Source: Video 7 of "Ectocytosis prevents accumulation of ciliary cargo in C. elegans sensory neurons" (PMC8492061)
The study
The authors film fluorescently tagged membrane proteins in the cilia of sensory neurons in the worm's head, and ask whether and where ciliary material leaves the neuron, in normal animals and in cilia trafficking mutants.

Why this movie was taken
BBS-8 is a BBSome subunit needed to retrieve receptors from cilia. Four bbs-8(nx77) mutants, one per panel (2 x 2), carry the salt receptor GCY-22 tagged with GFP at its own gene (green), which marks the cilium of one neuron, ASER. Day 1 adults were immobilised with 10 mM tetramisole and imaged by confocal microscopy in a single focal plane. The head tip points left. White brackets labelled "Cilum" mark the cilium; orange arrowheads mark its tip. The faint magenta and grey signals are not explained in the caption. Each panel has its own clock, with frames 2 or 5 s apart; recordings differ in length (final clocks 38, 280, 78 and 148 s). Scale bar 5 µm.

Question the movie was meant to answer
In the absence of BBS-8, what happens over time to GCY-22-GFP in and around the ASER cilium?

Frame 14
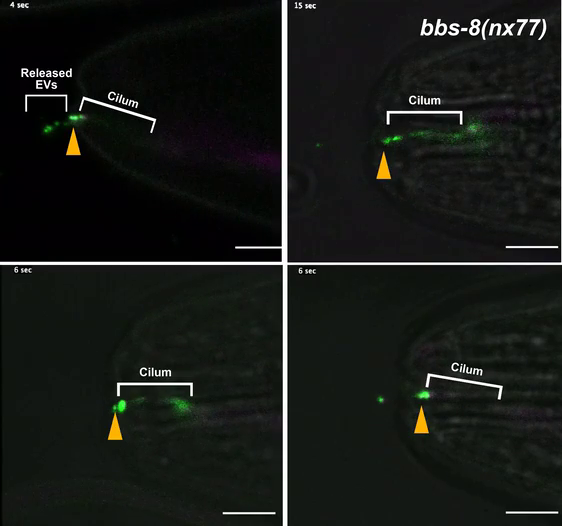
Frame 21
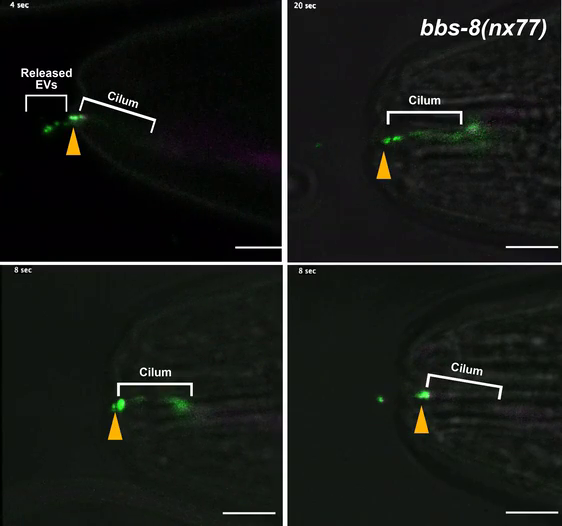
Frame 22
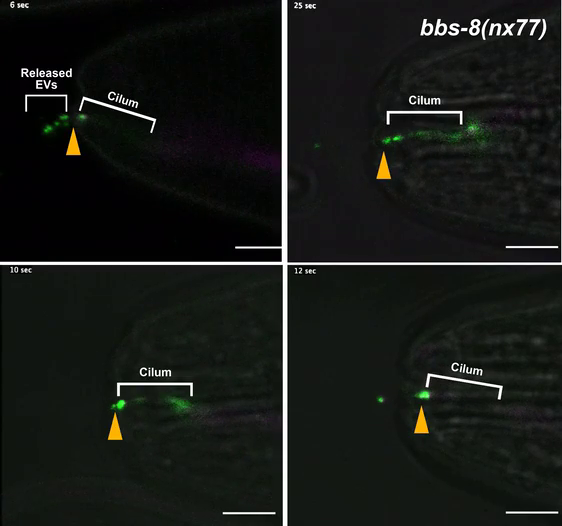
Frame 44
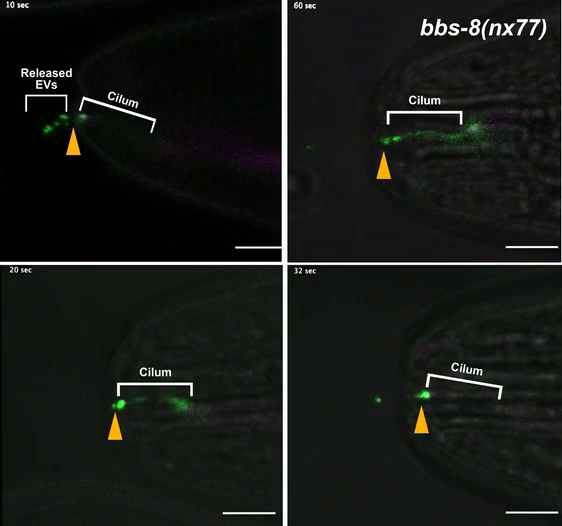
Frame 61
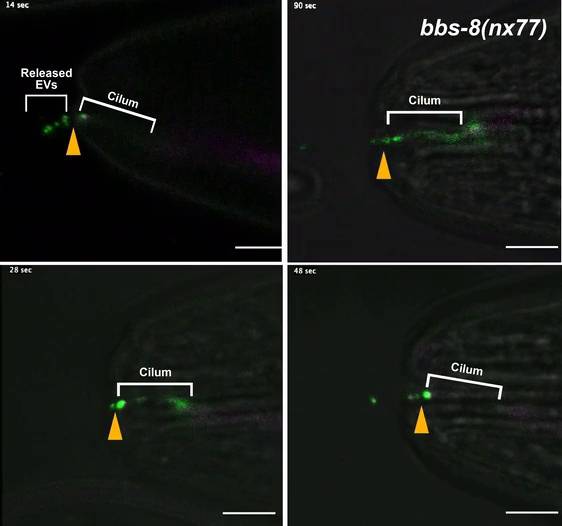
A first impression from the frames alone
One cilium appears to lose tip material in two steps: a receptor-rich portion first, then material carrying the unexplained grey signal and little GCY-22. Seen: the tip pool splits between 4 and 6 s. Its distal, GCY-22-GFP-rich part joins the EV string, and the dim remnant at the tip has a whitish, mixed signal. The remnant is stable for about 28 s. It dims between 34 and 36 s, and by 38 s a compact grey-bearing spot lies on the EV shed earlier, where GFP rises only slightly. Inference: the tip may hold adjoining domains of different composition that leave separately, so shedding could be cargo-selective. Alternatives are a pulse of glial or pore secretion, a scattering or reflective particle in the grey channel, or a focus change. The crossing itself is not caught.

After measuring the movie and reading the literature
A whitish piece follows receptor-rich vesicles from cilia
In two of four mutant worms, a piece carrying an unidentified whitish signal left the tip of a salt-sensing cilium after greener, receptor-rich vesicles had already gone, but it is unknown whether that signal is a cell-filling red dye, scattered light or a second cargo.

Two tests that the claim needs cannot be run: separating the merged channels, and following a second labelled membrane cargo. What follows is about a whitish signal of unknown identity.

In the top-left animal the reader's sequence is in the pixels. The tip pool is graded before anything detaches, nearly pure GFP at its outer end and about half whitish signal at its inner end. Between 4 and 6 s the outer part joins the vesicle string. The remnant keeps its whitish level for 28 s, then loses about 2,000 units while the near vesicle gains 1,400, each about six plateau SDs, with little change in GFP. Some results go against a tidy story: step 1 also removed about 43% of the whitish signal, much of what left in step 1 was not recovered in the plane, and the crossing in step 2 was not caught. Drift and cuticle brightness show no jump, but a focus test on the tip itself failed, so local tilt remains possible.

On checking the shed vesicles of the bottom-right animal I found a second case, which corrects my earlier count. A vesicle leaves the tip with a non-green/green ratio of 0.66 and is followed outward; the tip loses matching amounts. A vesicle already outside has 0.33 at the same brightness, though its ratio climbs to 0.48 as it dims. So a later, whiter piece is seen in 2 of 4 animals; a stable grey-rich remnant that is then lost, in 1 of 4. The other two tips show no sign, and the other movies opened cannot test it.

Two identities fit about equally. The signal is neutral at both ends of step 2 and so is the cuticle outline, as for scattered light. But the paper's strain list includes bbs-8; GCY-22-GFP with cytosolic mKate in ASER, Fig 4H shows green vesicles beyond a magenta cilium, and magenta plus green is white. The white ciliary base in another panel is also neutral, so colour cannot decide. Selective shedding of membrane domains is not shown.

The paper reports fast tip shedding here and, elsewhere, vesicles of mixed content from ASER and IL2; Fig 9 draws one kind of apical ectosome. Distinct vesicle subsets are known from male cilia, and heterogeneous vesicles from bbs-8 amphids. What is left as new is small: successive pieces from one ASER tip may differ. Opening the raw channels at 34-38 s (top left) and during the bottom-right departure would settle it.

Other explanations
(b) mKate overlay, about 40%. For: strain OQ388 is bbs-8; GCY-22-GFP plus pGcy-5::mKate in ASER; the magenta band of Video 7 fits the ASER dendrite; Fig 4H shows green EVs beyond a magenta cilium; bottom right has a magenta streak behind the green tip, and sheds a whitish EV. The second piece would then be an ectosome or tip fragment with more cytosol per receptor. Against: needs red and green to balance over a wide range of brightness; the caption does not name the strain.
Local focus/tilt with an unrelated particle arriving, about 10% (top left only). For: single plane, unrecovered signal at both steps, crossing not seen, focus test on the remnant failed. Against: no drift or cuticle jump, matched colour and timing, and a tracked case in bottom right.
Cargo-selective shedding of membrane domains, about 10%: fits the gradient in one animal but has no labelled second cargo.
Display or codec whitening of bright green: unlikely. Far EVs stay near 0.2 top left, and matched-brightness EVs differ 0.66 to 0.33 bottom right; but dimming raised the ratio of the far EV to 0.48.

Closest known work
Nearest opened: PMC8492061 (source). Same: tip shedding in bbs-8, and vesicles from one neuron class that differ in content (IL2 tip ectosomes with or without TSP-7; ASER vesicles with TSP-6, GCY-22 or both). Left as new: successive pieces from one ASER tip that differ in a non-GFP signal, in 2 of 4 animals, unidentified.
PMC12633741 (opened, passages): CLHM-1 and PKD-2 in discrete EV subsets, mostly base versus tip of male cilia; differs in site and has labelled cargoes.
PMC7043889 (opened, passages): bbs-8(nx77) male amphids hold EVs heterogeneous in size and appearance (TEM); no timing or cargo.
PMC11724091 (abstract only): BBSome-deficient mammalian cells shed ectosomes through CDC42 and actin.
PMC9593189: could not be opened.

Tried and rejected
My first submission said that 0 of 3 other panels repeat it; that rested on tip ratios only. Measuring shed EVs found a whitish EV bottom right, so I withdrew it. First crop missed the tip; first close-ups of other panels missed the tips, redone. Sign of G-M and colour slope with a PCMC control did not identify the channel. First registration returned zeros; repeat failed on a library option, then ran. Remnant-width test spoiled by bracket pixels. Searches found no report of sequential shedding of different compositions from one worm cilium tip.

